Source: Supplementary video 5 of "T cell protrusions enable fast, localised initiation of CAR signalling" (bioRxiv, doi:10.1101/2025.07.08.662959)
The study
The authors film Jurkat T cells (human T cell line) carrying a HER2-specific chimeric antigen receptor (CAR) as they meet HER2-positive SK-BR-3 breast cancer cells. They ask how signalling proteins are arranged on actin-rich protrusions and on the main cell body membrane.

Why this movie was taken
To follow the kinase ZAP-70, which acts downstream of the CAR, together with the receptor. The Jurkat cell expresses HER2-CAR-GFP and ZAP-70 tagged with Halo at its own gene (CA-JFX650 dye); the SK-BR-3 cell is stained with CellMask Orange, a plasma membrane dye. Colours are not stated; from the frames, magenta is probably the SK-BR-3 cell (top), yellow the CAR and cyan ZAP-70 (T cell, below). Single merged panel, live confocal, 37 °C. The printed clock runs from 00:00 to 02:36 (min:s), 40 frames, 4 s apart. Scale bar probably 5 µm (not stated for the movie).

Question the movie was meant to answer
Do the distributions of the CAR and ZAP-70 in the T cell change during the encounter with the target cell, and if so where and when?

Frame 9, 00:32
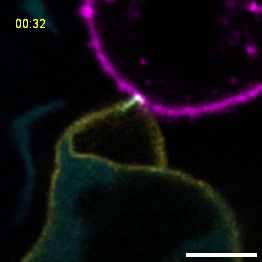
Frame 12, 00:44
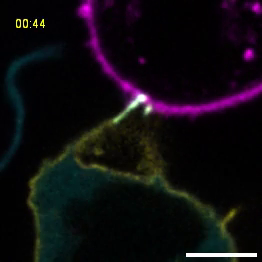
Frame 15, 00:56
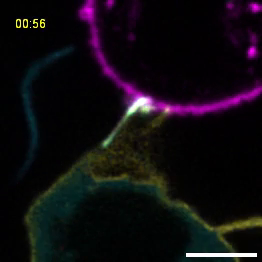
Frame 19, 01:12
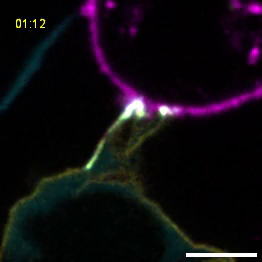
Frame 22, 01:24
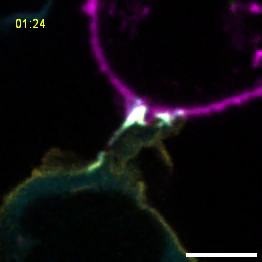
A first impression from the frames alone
ZAP-70/CAR domain with a sharp rear edge advances along the protrusion with a cancer cell membrane strand, which persists where CAR and ZAP-70 thin out. Seen: the ZAP-70/CAR spot grows into a rod with an abrupt, often bright rear end. The rod reaches the body junction by 01:12 at roughly 0.1-0.13 µm/s. CAR-lined shaft behind it shows no clear ZAP-70. A faint CellMask strand follows the rod. At 01:12-01:20 a CellMask-tinted bead lies in a stretch poor in both T cell proteins and sits closer to the body in the later frame. Established: tension or actin flow can pull membrane tethers, and ITAM phosphorylation recruits ZAP-70. Inference: the T cell may reel target membrane along its own protrusion, carrying the triggering surface to the body before the bodies meet. A cancer cell process already lying there, or one growing along the shaft, could look the same. A short CellMask spike elsewhere on the target at 00:08-00:12 shows that it can make thin processes.

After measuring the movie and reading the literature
T cell may reel in cancer cell membrane
In one filmed encounter, a sharply ended patch of receptor and ZAP-70 travelled about 5 µm along a CAR T cell's protrusion to its body in 40 s, together with a faint strand that is probably cancer cell membrane; whether the T cell pulled it is untested.

A Jurkat cell carrying a HER2 CAR touches a breast cancer cell with one curved protrusion. The first reader saw a ZAP-70/CAR domain run down it with a thread of cancer cell membrane. What moves the thread cannot be tested here: that needs a target-specific tag, 3D imaging and actin or myosin II inhibition. What follows is one protrusion in one cell. I separated the merged colours arithmetically, traced the protrusion in each frame and measured the three signals along it.

The moving domain is real. Its end travels 5 µm in 40 s, 0.13 µm/s, and from frame 12 is a boundary 0.2-0.3 µm wide, about what the blurred image allows. CAR-lined membrane beyond it carries no visible ZAP-70.

The thread is real too. CAR-GFP leaks into the CellMask channel at 0.15-0.22 of its brightness on free protrusions. Where CAR and ZAP-70 thin out at frames 19-21 the ratio is 0.66-0.91, and mid-thread excess is 10-17 grey levels against a pixel s.d. of 2.7. Near the leading end it is 5-11 and vanishes at frames 21-22, so the thread reaching the very front is not secure. It also dims after frame 22. The separate moving bead is not supported.

Who moves the membrane? At frames 16-20 a ZAP-70 gap moves with the rod end, spacing 2.5-2.7 µm. The line is nearly straight and the target contour is drawn to a point. This fits a joined patch carried rearwards, drawing out target membrane. But spacing grew at frames 12-16, as in lengthening at the far end, and the gap is in T cell proteins. A target filopodium growing along the shaft, or a process already there, remains possible. I put pulling at 0.42.

In 1 of 5 other movies, Video 8, a CAR bead moves towards the T cell at the end of a CellMask strand. That strand was there before the bead moved, which favours a pre-existing process, and a second bead later went back. The truncated-CAR movie shows only short clusters, one cell and no test.

Fig. 3A shows the line at 01:16, but the text describes only clusters and the drawn target outline omits the strand. Word searches of preprint and EMBO J version found no pulling or trogocytosis. Rearward carriage of particles along filopodia is known for papillomavirus at 2.2 µm/min, and T cells capturing membrane is well known. The union of the two with a ZAP-70 zone is what may be new.

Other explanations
(a) Target filopodium growing along the shaft, contact zipping up behind its tip: 0.25. For: the target makes spikes, filopodial speed fits (established knowledge), far-end lengthening at frames 12-16, and the paper reports target projections that cluster CAR. Against: gap and end move together at frames 16-20; target drawn to a point.
(b) Pre-existing target process, or rod rotating into plane: 0.20. For: the body turns and sheets enter and leave the plane; the Video 8 strand precedes its bead's motion. Against: CAR shaft is in plane ahead of the rod from frame 9 and the front crosses it steadily.
(c) Activation spreading in the T cell membrane alone: 0.07. Against: CellMask excess along the strand.
(d) Bleed-through or dye transfer: 0.06. Linear bleed-through is excluded for mid-strand; dye transfer is not excluded.

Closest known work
Nearest opened: PMC2518865. HPV-16 particles on filopodia are carried to the HeLa cell body by actin flow, 2.2±0.8 µm/min, blocked by blebbistatin and cytochalasin D. Same: bound ligand moves rearwards along a protrusion. Differs: free particles, no signalling readout, no target membrane, 3-4 times slower. Left as new: a ZAP-70-positive zone moving so with a target membrane strand, n=1.
PMC13187322 (published version, opened by word search): same study; no match for trogocyt-, tether, retrograde, pull, retract, stretch.
Abstracts only: PMC4448150 (CTL projections with rearward-flowing actin); PMC9963302 (trans-endocytosis of pMHC-TCR); PMC11031382 (macrophage nanoprotrusions deposit membrane on T cells); PMC10652537 and PMC8151334 (trogocytosis reviews).

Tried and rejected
First crosstalk fit included the scale bar and gave false M/Y near 1; refitted. Separate moving CellMask bead: the excess maximum jumps (2.36, 2.01, 3.59 µm at frames 19-21), so it is not supported; the bead seen by eye is probably the CAR/ZAP-70 gap unmasking the strand. CAR/ZAP-70 spot at frames 25-26 as a torn-off target fragment: excess 9-14 grey in a bright region; not claimed. CellMask front alone: unstable at frames 9, 21, 22; not used for speed.

